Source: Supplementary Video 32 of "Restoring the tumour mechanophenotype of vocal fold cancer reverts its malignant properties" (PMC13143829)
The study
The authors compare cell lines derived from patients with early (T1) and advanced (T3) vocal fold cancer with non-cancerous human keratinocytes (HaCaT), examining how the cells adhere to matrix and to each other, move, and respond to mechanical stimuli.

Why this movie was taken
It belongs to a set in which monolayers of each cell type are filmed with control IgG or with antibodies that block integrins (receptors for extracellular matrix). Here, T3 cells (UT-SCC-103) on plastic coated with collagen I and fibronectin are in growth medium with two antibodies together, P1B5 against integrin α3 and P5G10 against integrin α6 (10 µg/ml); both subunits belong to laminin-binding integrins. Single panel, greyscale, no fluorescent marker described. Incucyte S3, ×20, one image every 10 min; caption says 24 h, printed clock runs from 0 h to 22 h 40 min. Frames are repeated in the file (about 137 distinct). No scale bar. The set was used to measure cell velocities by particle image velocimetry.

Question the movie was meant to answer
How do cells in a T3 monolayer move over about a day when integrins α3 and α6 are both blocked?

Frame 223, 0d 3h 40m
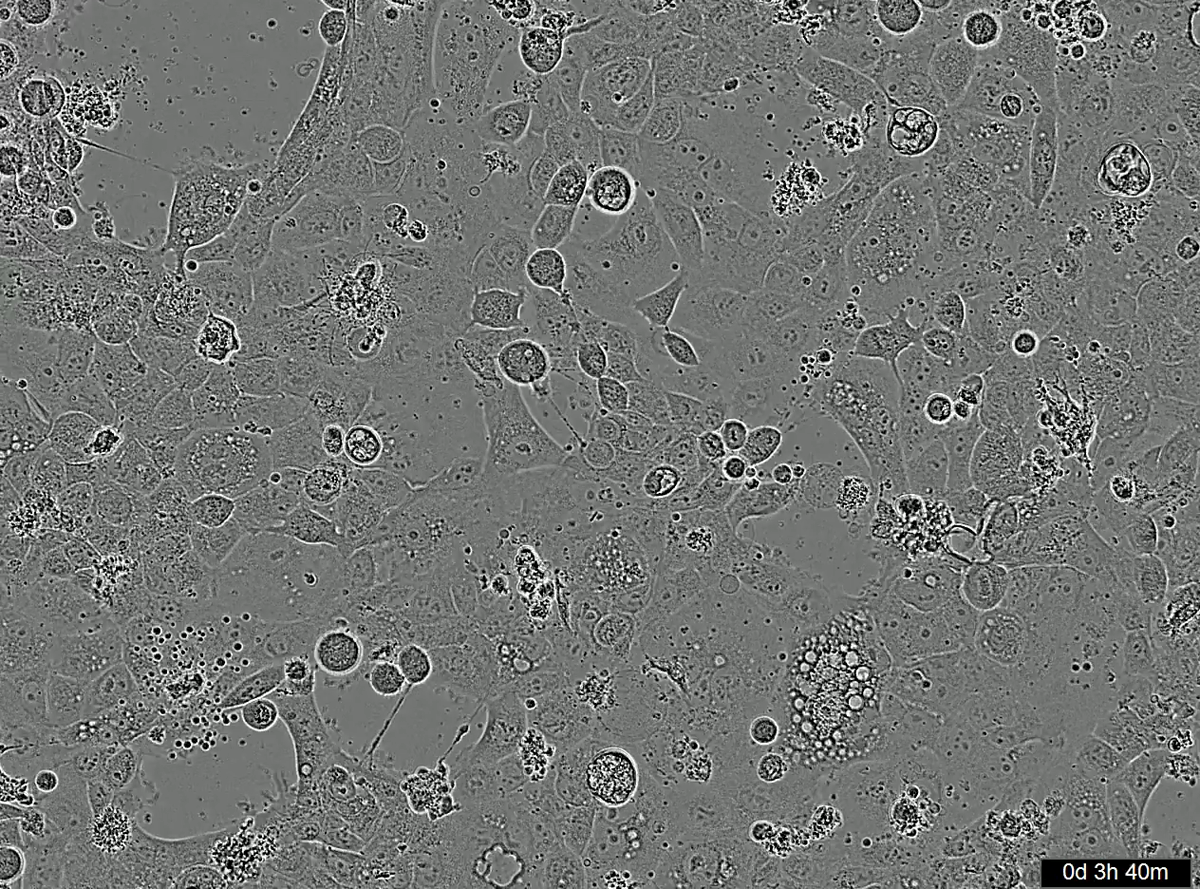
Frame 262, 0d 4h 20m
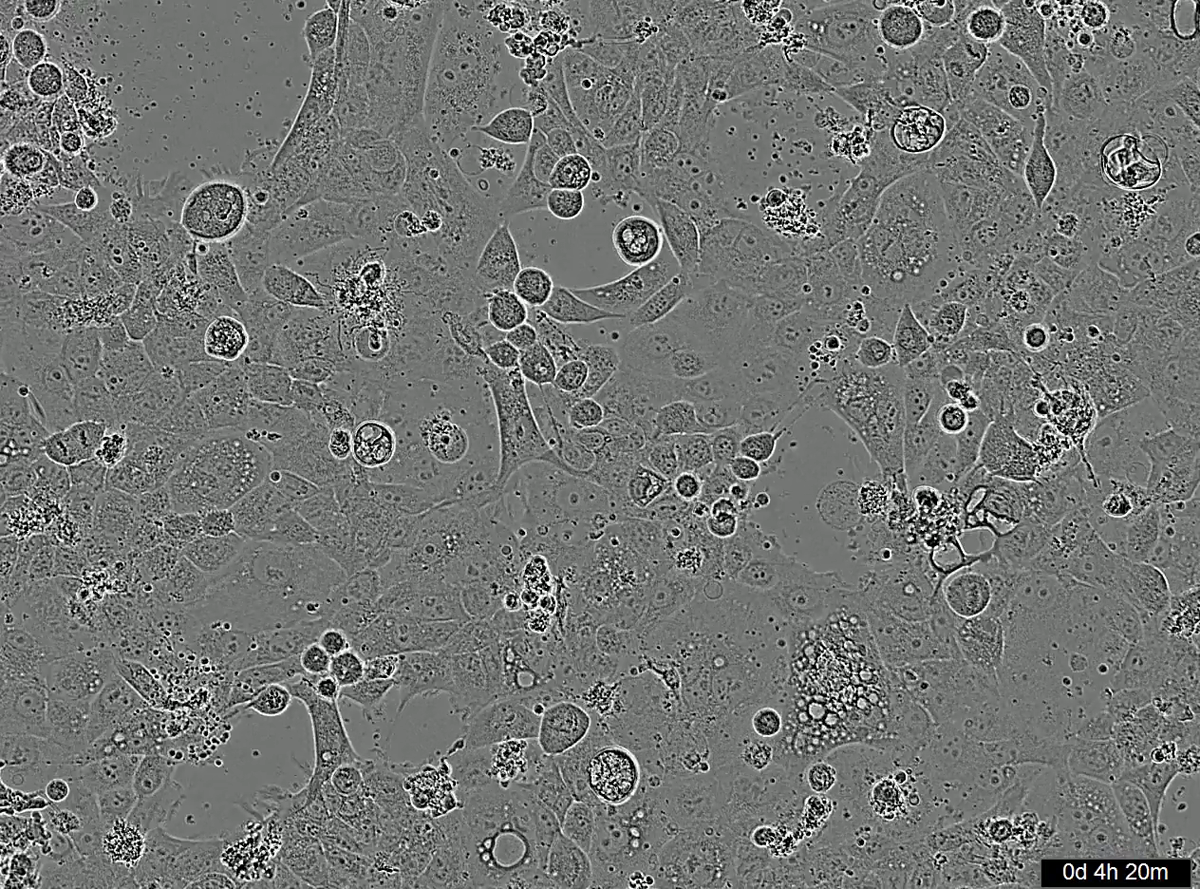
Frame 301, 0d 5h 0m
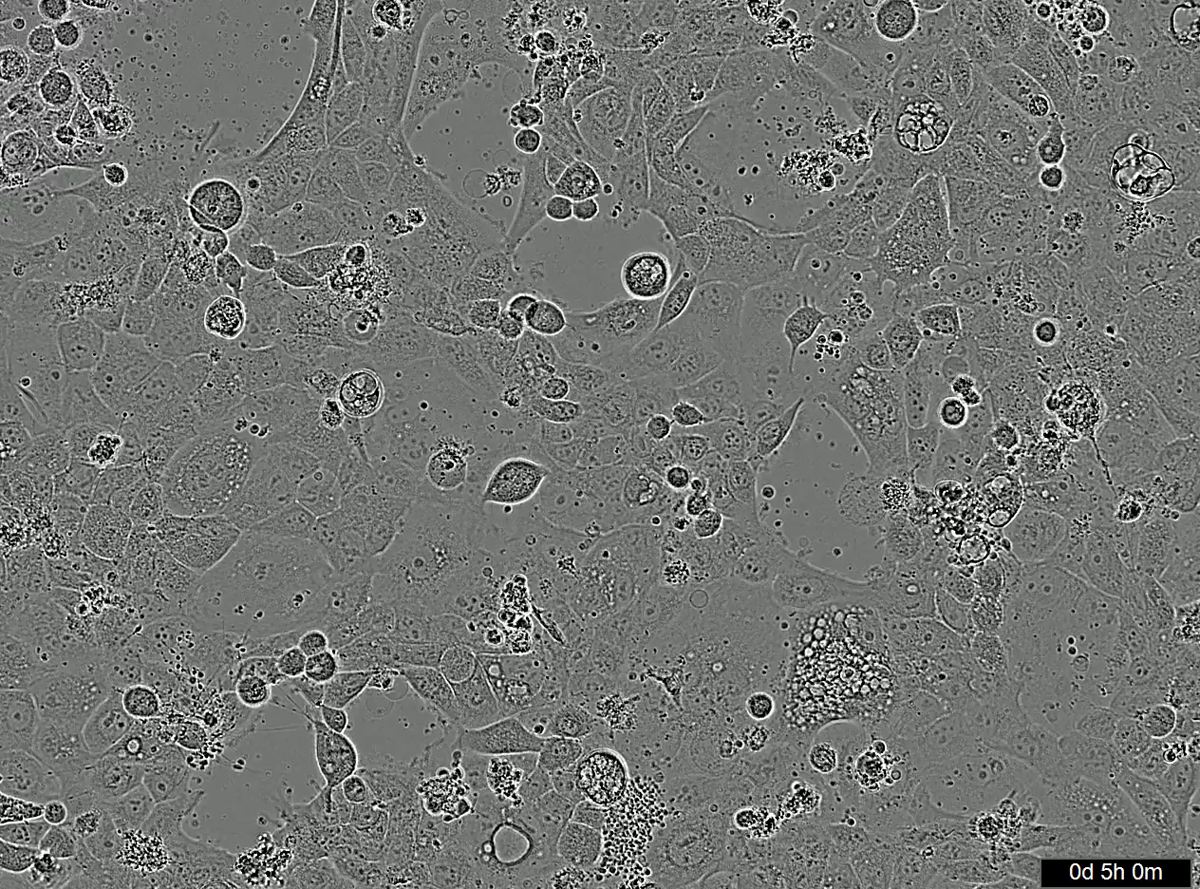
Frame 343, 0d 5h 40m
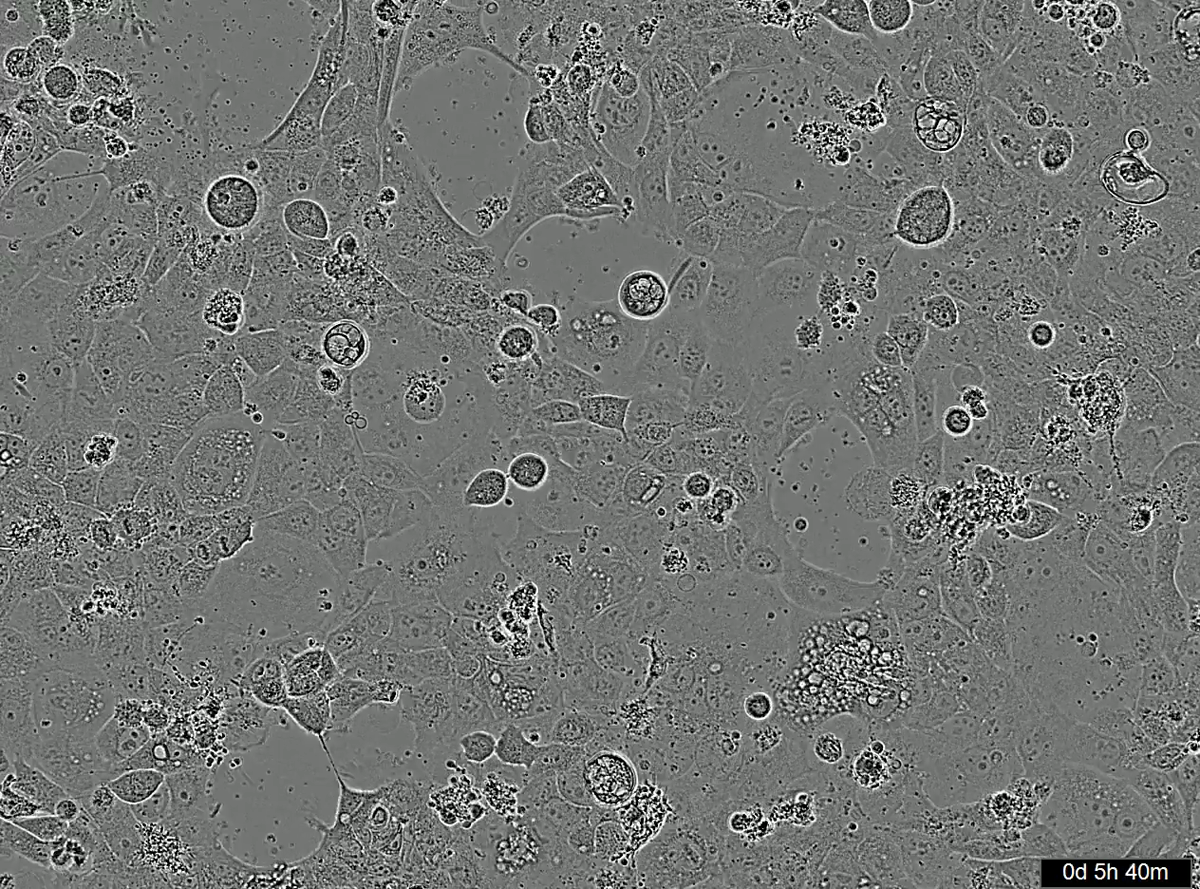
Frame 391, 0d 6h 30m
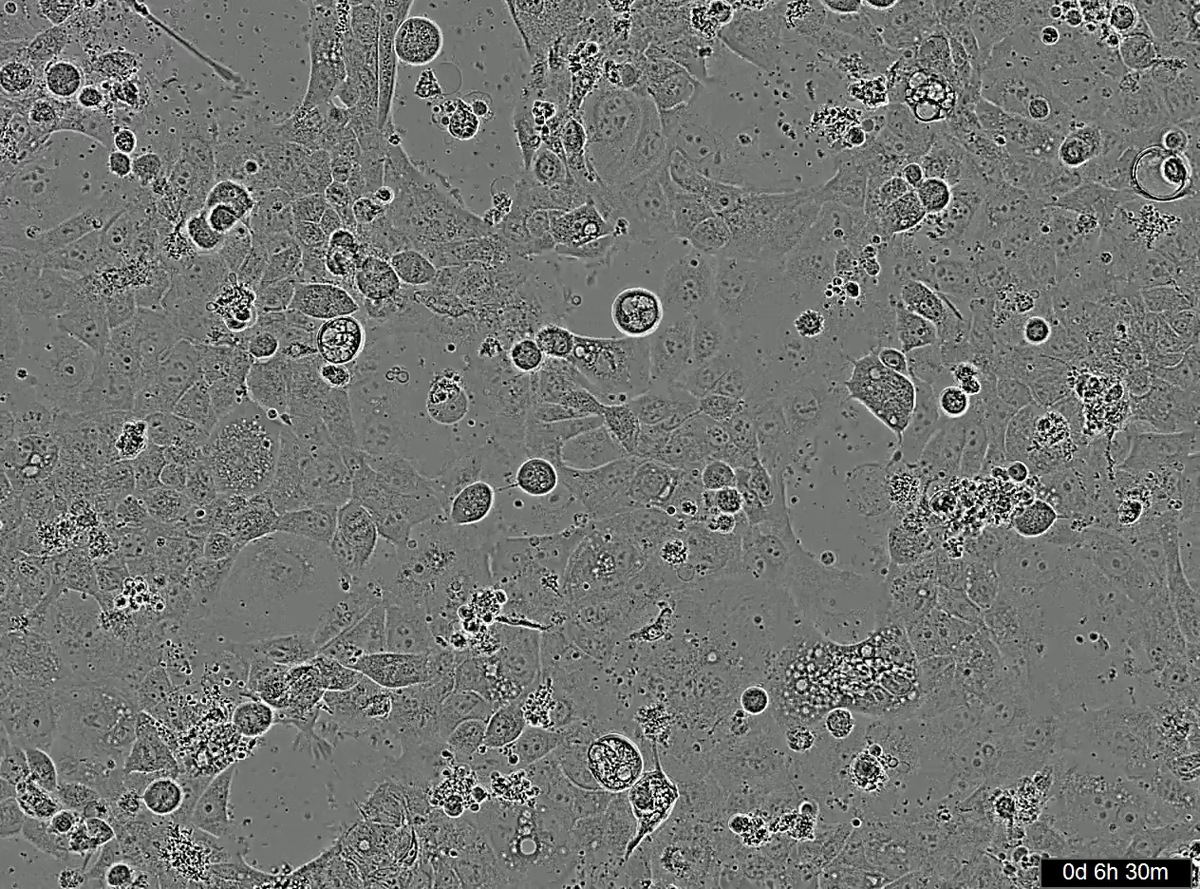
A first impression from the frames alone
Repeated apparent multipolar division of giant cells after long rounding. Seen: several unusually large cells round slowly, bleb or lobe within about 10-20 min, and leave three or more round bodies (about 4 h 10 min to 4 h 20 min, 6 h 0 min to 6 h 30 min, 7 h 40 min to 7 h 50 min, 15 h 10 min). Some groups then flatten, whereas small cells give two daughters quickly. Established: extra centrosomes cause multipolar spindles and slow mitosis. Inference: the line carries a polyploid giant subpopulation that keeps dividing, possibly producing diverse progeny. Ploidy and spindles are not visible here.

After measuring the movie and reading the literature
Large cancer cells split three ways, often re-merge
In one film of advanced vocal fold cancer cells, eight large rounded cells cleaved at once into three or four bodies, and in five of the six that could be followed the bodies appeared to flow back into one outline, one of which then died.

Untestable here, and first: no label shows DNA, spindle poles or centrosomes, so ploidy and multipolar spindles stay inferred; daughters were not scored against mother size; and each condition is one field.

Cancer cells with doubled genomes often try to divide in more than two directions. The first reader suspected this in a T3 vocal fold cancer monolayer, and the cleavages are there. Large cells become smooth spheres for roughly 20-90 minutes, bleb within about one 10-minute interval, and resolve into three or four smooth bodies. Eight clear cases were found, six at or near the listed places and two more by a census of 66 large-disc endings, many of which were dead or non-mitotic. Three of the eight mothers (r18-20 px) were no larger than cells that divide in two, so 'giant' fits only the larger ones. Body counts reach three or four in all eight, though one two-way control also read three in a frame.

What follows narrows the reader's inference. In five of six cases that could be followed, separate outlines disappear: four bodies at 15h20 are one outline at 15h40; three bodies on the right last from 7h50 to about 8h30, merge, and the cell dies from 9h10. The sixth goes from three bodies to two. Two are unresolved, one of which showed three flat outlines for a time. So 'producing diverse progeny' is not the usual visible outcome in this field, although sliding of one daughter over another cannot be excluded without labels. 'Keeps dividing' is untested: none of the eight was seen to divide this way twice.

The blocking antibodies are not needed: the T3 IgG field has four events. There, one ends as one large cell, one at the image edge seems to, one begins to rejoin but later shows several outlines, and one is unclear. Other findings also count against a simple rule: large cells in both T3 fields also divide in two, and several die without finishing cleavage. T1 cells with the same antibodies gave no clear case in 39 endings, and HaCaT none in three, but T1 discs were seldom as large, so line and size are confounded. T3 anti-alpha3 and T1 IgG could not be inspected by eye.

Figure 3 and Extended Data Figure 4 use these conditions for motion and clustering, not division; the text was read only in part. Multipolar division of polyploid cells after failed cytokinesis and multipolar mitosis without cytokinesis in giant ovarian cancer cells are already published. What remains is a clear example in another line, of modest interest. H2B/tubulin imaging, scoring poles and final cell number against mother size, would settle it.

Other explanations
1) Apoptotic fragmentation: against, bodies are smooth and most respread; for, E5 dies and (496,418) breaks into about three dying clumps (not counted). About 5%.
2) Several cells already in one sphere, or cell-in-cell: vacuolated or nested spheres exist and E3 holds an inclusion; E4-E6 begin as one flat cell. About 7%.
3) Two-way division beside an overlapping neighbour: unlikely for E2, E5, E6 and (930,202); possible at (382,276), which was not counted. About 3%.
4) Daughters that stay separate but slide over or under each other, looking merged: not excluded without membrane or nuclear label; it would weaken the re-merger claim, not the cleavage.
5) Effect of blocking alpha3/alpha6: not needed, since IgG has 4 events; an effect on frequency is untested (one field per condition).

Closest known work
Nearest opened: PMC6721694 (passages). Heated MGC-803 and MCF-7 cells: polyploid cells from cytokinesis failure or fusion divide multipolarly more often than bipolarly. Same: large cells, multipolar division, failed cytokinesis. Differs: heat-induced, other lines.
PMC9957731 (opened, passages). Live H2B/tubulin imaging of polyploid giant ovarian cancer cells with multipolar endomitosis lacking cytokinesis. Same kind of cell and outcome; differs in tissue, and it has the labels missing here.
Not opened, abstract openings only: PMC4891019 (abscission failure and cytokinesis regression before multipolar mitosis, chrysotile); PMC2289843 (chromosome segregation in multipolar cancer mitoses); PMC3208627 (p53 and multipolar mitosis in tetraploid cells).
Left as new: only the example in UT-SCC-103, with transient bodies rejoining. One search found no such report for this line; that is a limited search.

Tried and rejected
Full-resolution detector gave no result in time; the half-resolution one recovered E1-E6. Small-cell comparison sheet and a second zoom of (930,202) returned no picture, so no rate by size is claimed. T3 anti-alpha3: body counts of 3 or more within 6 frames in several of 8 large tracks tested, but a two-way control also gave 3 once, so they are not evidence. Tracks with r>=22 px: main 14 of 497, T3 IgG 10 of 779, T3 anti-alpha3 6 of 531, T1 anti-alpha3alpha6 3 of 408, T1 IgG 3 of 665; dead cells are included, so this does not show that T3 has more giants. Not counted: (382,276), (496,418), main f982, IgG f103.

